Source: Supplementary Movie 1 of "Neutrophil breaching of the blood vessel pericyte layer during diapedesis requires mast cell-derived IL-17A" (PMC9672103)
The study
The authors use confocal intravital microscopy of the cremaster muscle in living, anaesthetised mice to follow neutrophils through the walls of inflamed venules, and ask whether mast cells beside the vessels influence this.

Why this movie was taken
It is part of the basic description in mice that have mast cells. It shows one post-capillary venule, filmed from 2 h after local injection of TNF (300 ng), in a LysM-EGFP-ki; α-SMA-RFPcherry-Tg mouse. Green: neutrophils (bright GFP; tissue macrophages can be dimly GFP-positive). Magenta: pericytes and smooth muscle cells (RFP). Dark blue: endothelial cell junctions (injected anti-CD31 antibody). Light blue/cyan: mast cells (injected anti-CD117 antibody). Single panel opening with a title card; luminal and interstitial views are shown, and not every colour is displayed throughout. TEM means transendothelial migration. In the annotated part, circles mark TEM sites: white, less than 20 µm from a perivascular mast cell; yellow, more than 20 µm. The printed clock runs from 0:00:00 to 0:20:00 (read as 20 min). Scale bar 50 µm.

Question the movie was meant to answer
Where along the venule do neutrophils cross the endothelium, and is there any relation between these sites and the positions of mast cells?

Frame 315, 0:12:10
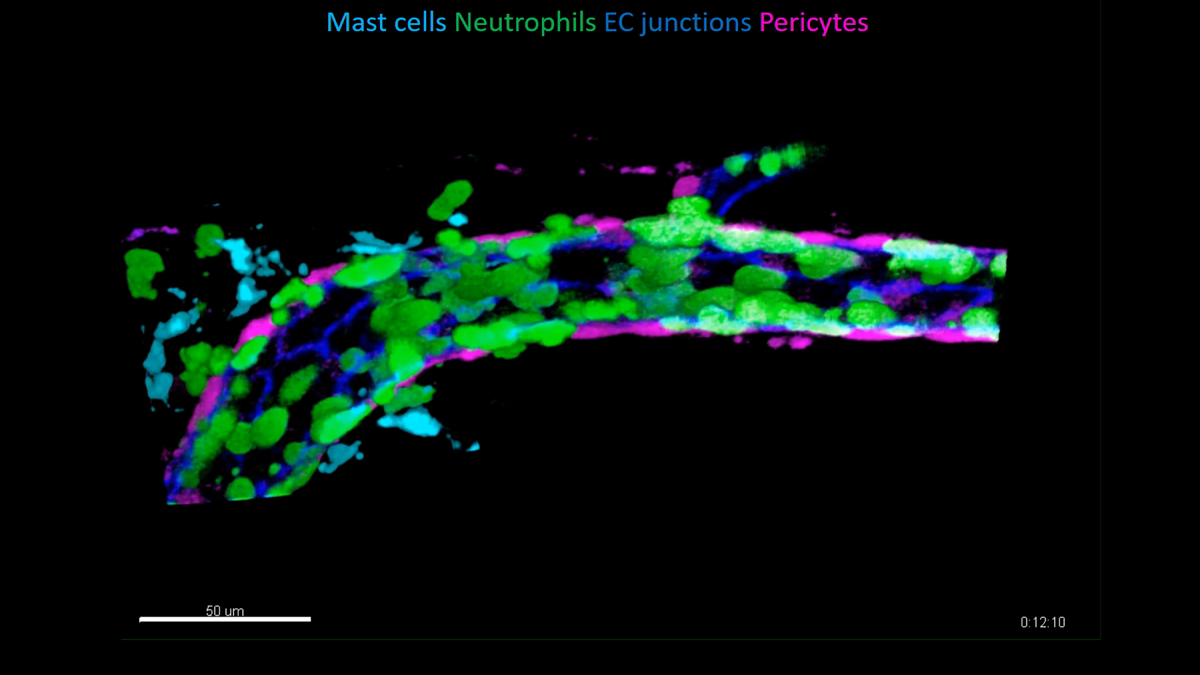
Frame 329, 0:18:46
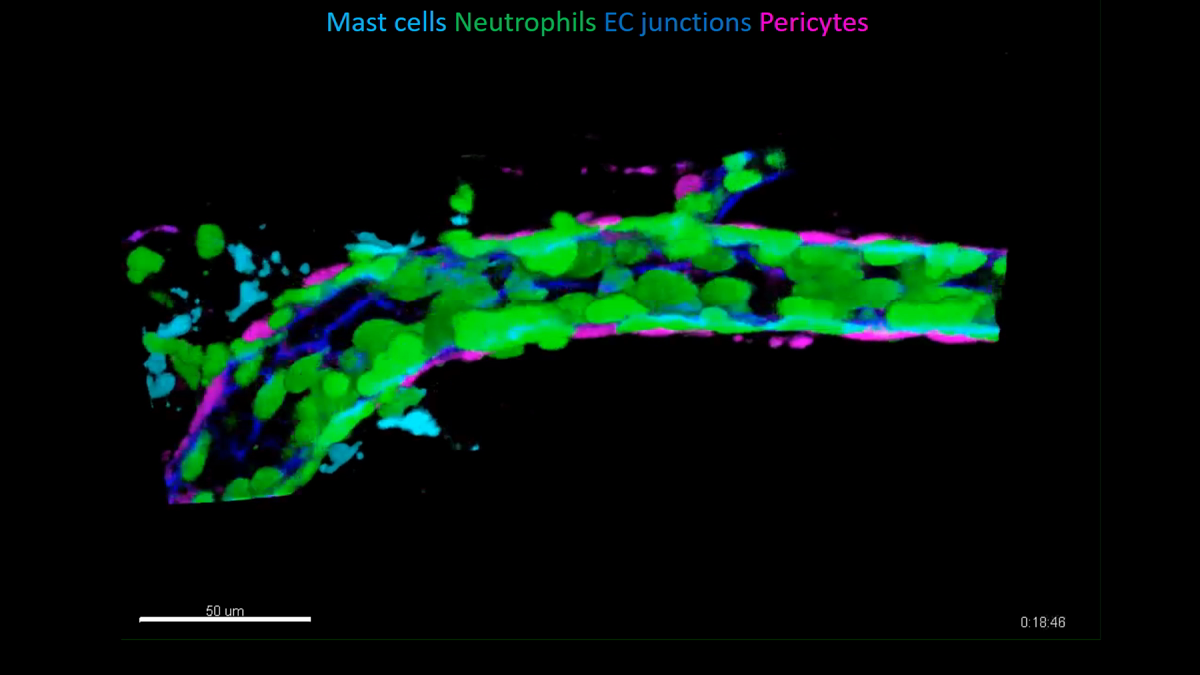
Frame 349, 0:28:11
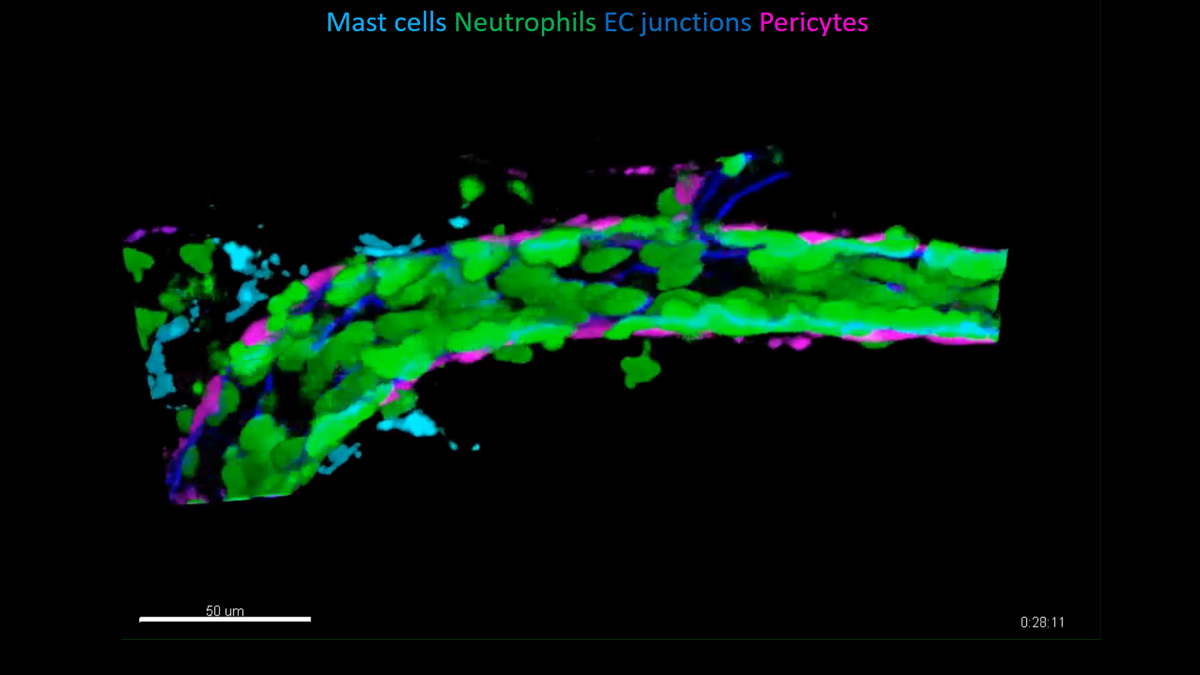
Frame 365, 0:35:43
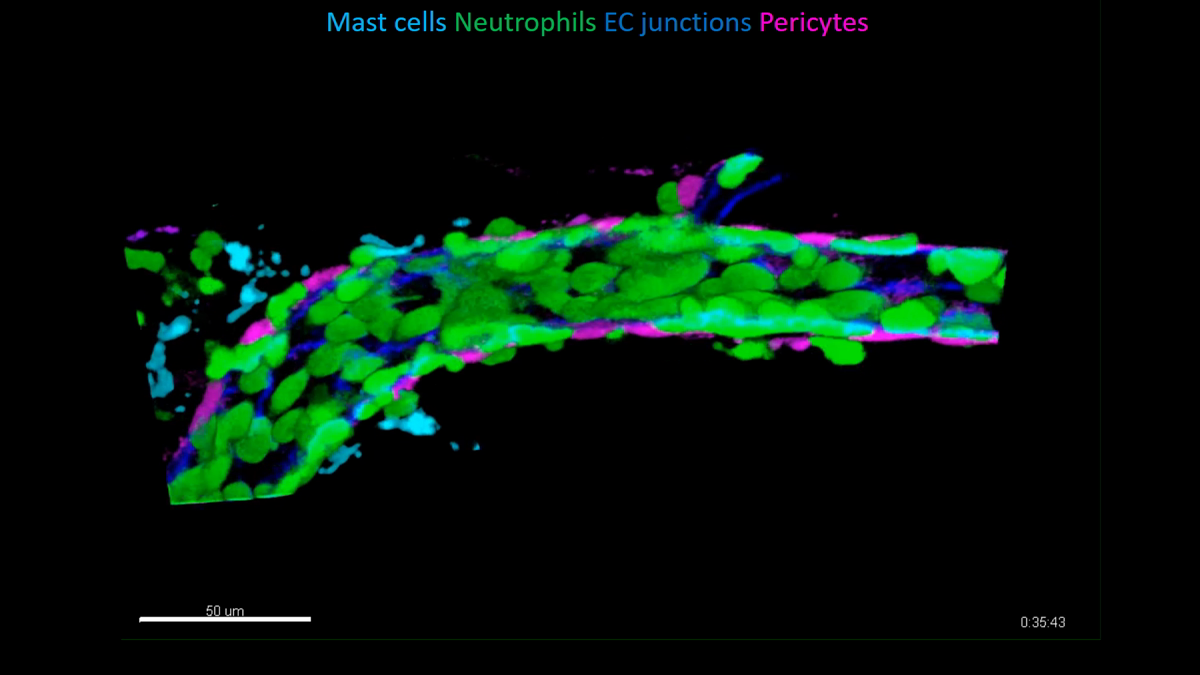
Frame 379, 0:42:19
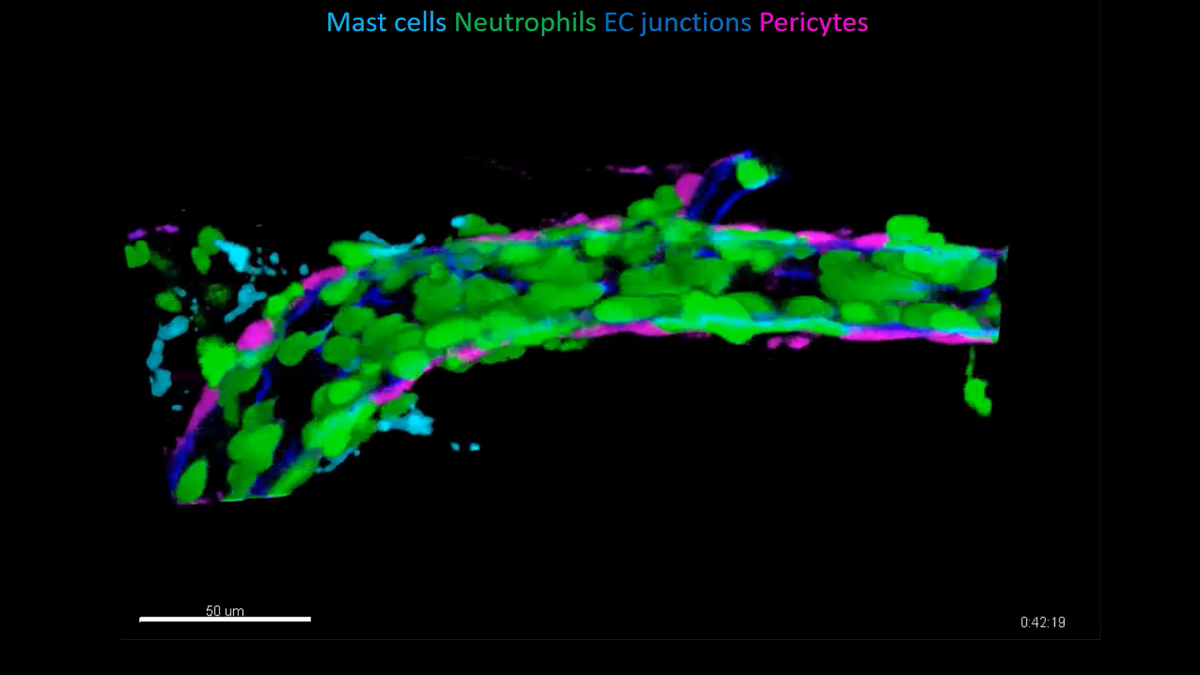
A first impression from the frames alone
A repeatedly used pericyte exit has no marked endothelial crossing beneath it. Seen: GFP-positive cells appear outside this break by about 5 min, form a cluster by 12 min and a chain by 19 min. The break is occupied again at about 51 and 57 min. Over a 20-min clock range that probably covers the same start of the recording, none of the eleven marked TEM sites lies at the lower outer bend. Known: neutrophils can crawl between endothelium and pericytes before leaving through a pericyte gap. Inference: the venule may have two separate gates, a scattered endothelial one and a focal pericyte one. A mast-cell influence could act on the second while leaving the first unaffected. The first cells may have crossed before recording.

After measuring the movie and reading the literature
Neutrophils leave vessels where paper already says
In one vessel, a few white blood cells left through one gap in the outer wall near mast cells with no marked inner-wall crossing beneath it, but eleven randomly placed marks would miss the gap that widely about one time in eight, and the source paper already reports the general pattern.

The central test could not be run: no cell can be followed from the lumen to the gap in this opaque rendering. The test that could be run did not support the claim: eleven random points would all lie at least 30 micrometres from the gap in 13% of draws.

To leave a venule a neutrophil passes the endothelium, then the pericyte sheath. The first reader saw a pericyte gap beside mast cells used by several cells, with no marked endothelial crossing beneath it, and proposed two gates.

In this one venule the gap is real. Green appears outside at 2-3 min, forms a cluster by 10-12 min and stretches to mast cells by 17-20 min. Its area rises from 0 to about 200 square micrometres, roughly 2-5 cells, then falls. Re-use at 51 and 57 min is not supported: green is there almost continuously, and the blank at 54 min is an imaging drop-out that dims mast cells and pericytes too. Other places along the wall also have green outside.

The annotated clip shares the recording's start, matching in 5 of 5 early time points. None of its 11 circles is at the gap; the nearest is 30 micrometres away, and a mast cell is 16 micrometres away, both in projection. These flat distances are rough: I find 6 of 11 circles within 20 micrometres of a mast cell, the authors 3 of 11.

The absence is weak evidence for other reasons. Crawls under the endothelium last about 15-20 min, so a cell outside at 3 min probably crossed before filming. A green cell already lies at the gap in the first frame. Only author-selected crossings are shown, and the paper counts more pericyte exits than endothelial crossings.

The interpretation is the paper's thesis, which its data support and this movie does not test: about 30% of endothelial crossings but 70% of pericyte exits are near mast cells, exits form hotspots, and loss of mast cells or IL-17A lowers exits while crossings are not significantly changed. Movies 2, 4 and 5 show exits near mast cells. Movie 6, without mast cells, marks both site types; 7 exits lie a median 20 micrometres from the nearest of 9 crossings, the same as chance. Entry and exit hotspots, close or distant, were already named in PMC6456621.

I commit to an ordinary pericyte-exit hotspot (80%). Where its cells crossed, and whether mast cells caused it, is untested. Nothing new is left beyond one unlabelled example.

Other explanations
(1) Crossings under the gap, before t=0 or unmarked: about 0.45 (a version of the same hotspot, so it overlaps with the 0.8). For: GFP cell at the gap at t=0; only author-isolated surfaces are shown and marks are mostly en face while the gap is in profile; mean TPM (~25) exceeds mean TEM (~15) per 300 um (Fig. 2b,e), also 20 against 14-15 with control antibody (Fig. 3g,i). Against: no mark there, which is weak.
(2) Chance sparseness of 11 marks explains 'no marked crossing' by itself: not excluded (13%).
(3) Tissue GFP cells arriving, not leaving: <0.05; growth begins at the gap and extends outward.
(4) The gap is an RFP display threshold: about 0.05 as sole account; dim pericyte cover cannot be excluded.
(5) Distinct re-use at 51 and 57 min: not supported, 54-min drop-out.

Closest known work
PMC9672103 (source, opened): the same two-step claim with counts and interventions; it does not name this gap.
PMC6456621 (opened): nearest independent paper. Hotspot I (endothelial entry) and hotspot II (exit from basement membrane and pericyte sheath) may be close or distant, with >20 min between; 3 neutrophils used one hotspot II within <5 min. No mast cells in the passages read.
PMC3448630 (abstract only): neutrophils use low-expression basement-membrane regions and pericyte gaps open.
PMC6303217 (abstract only): CXCL1 supports sub-endothelial crawling, CXCL2 junction breaching.
Left as new: nothing beyond one unlabelled example.

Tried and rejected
Dating the annotated clip by mast-cell shape: ambiguous; replaced by overlap of TEM surfaces. Wall kymograph: some bins saturate at contour corners, used only to show the gap is not unique. Re-use at 51 and 57 min: rejected, imaging drop-out. Movie 6 separation (median 20 um) first read as support for distinct sites: withdrawn, it equals random placement. 2-D mast-cell distances: do not reproduce the authors' 3-D classes (6 against 3 of 11). Tracking cells from lumen to gap: not attempted, cells merge in the rendering.

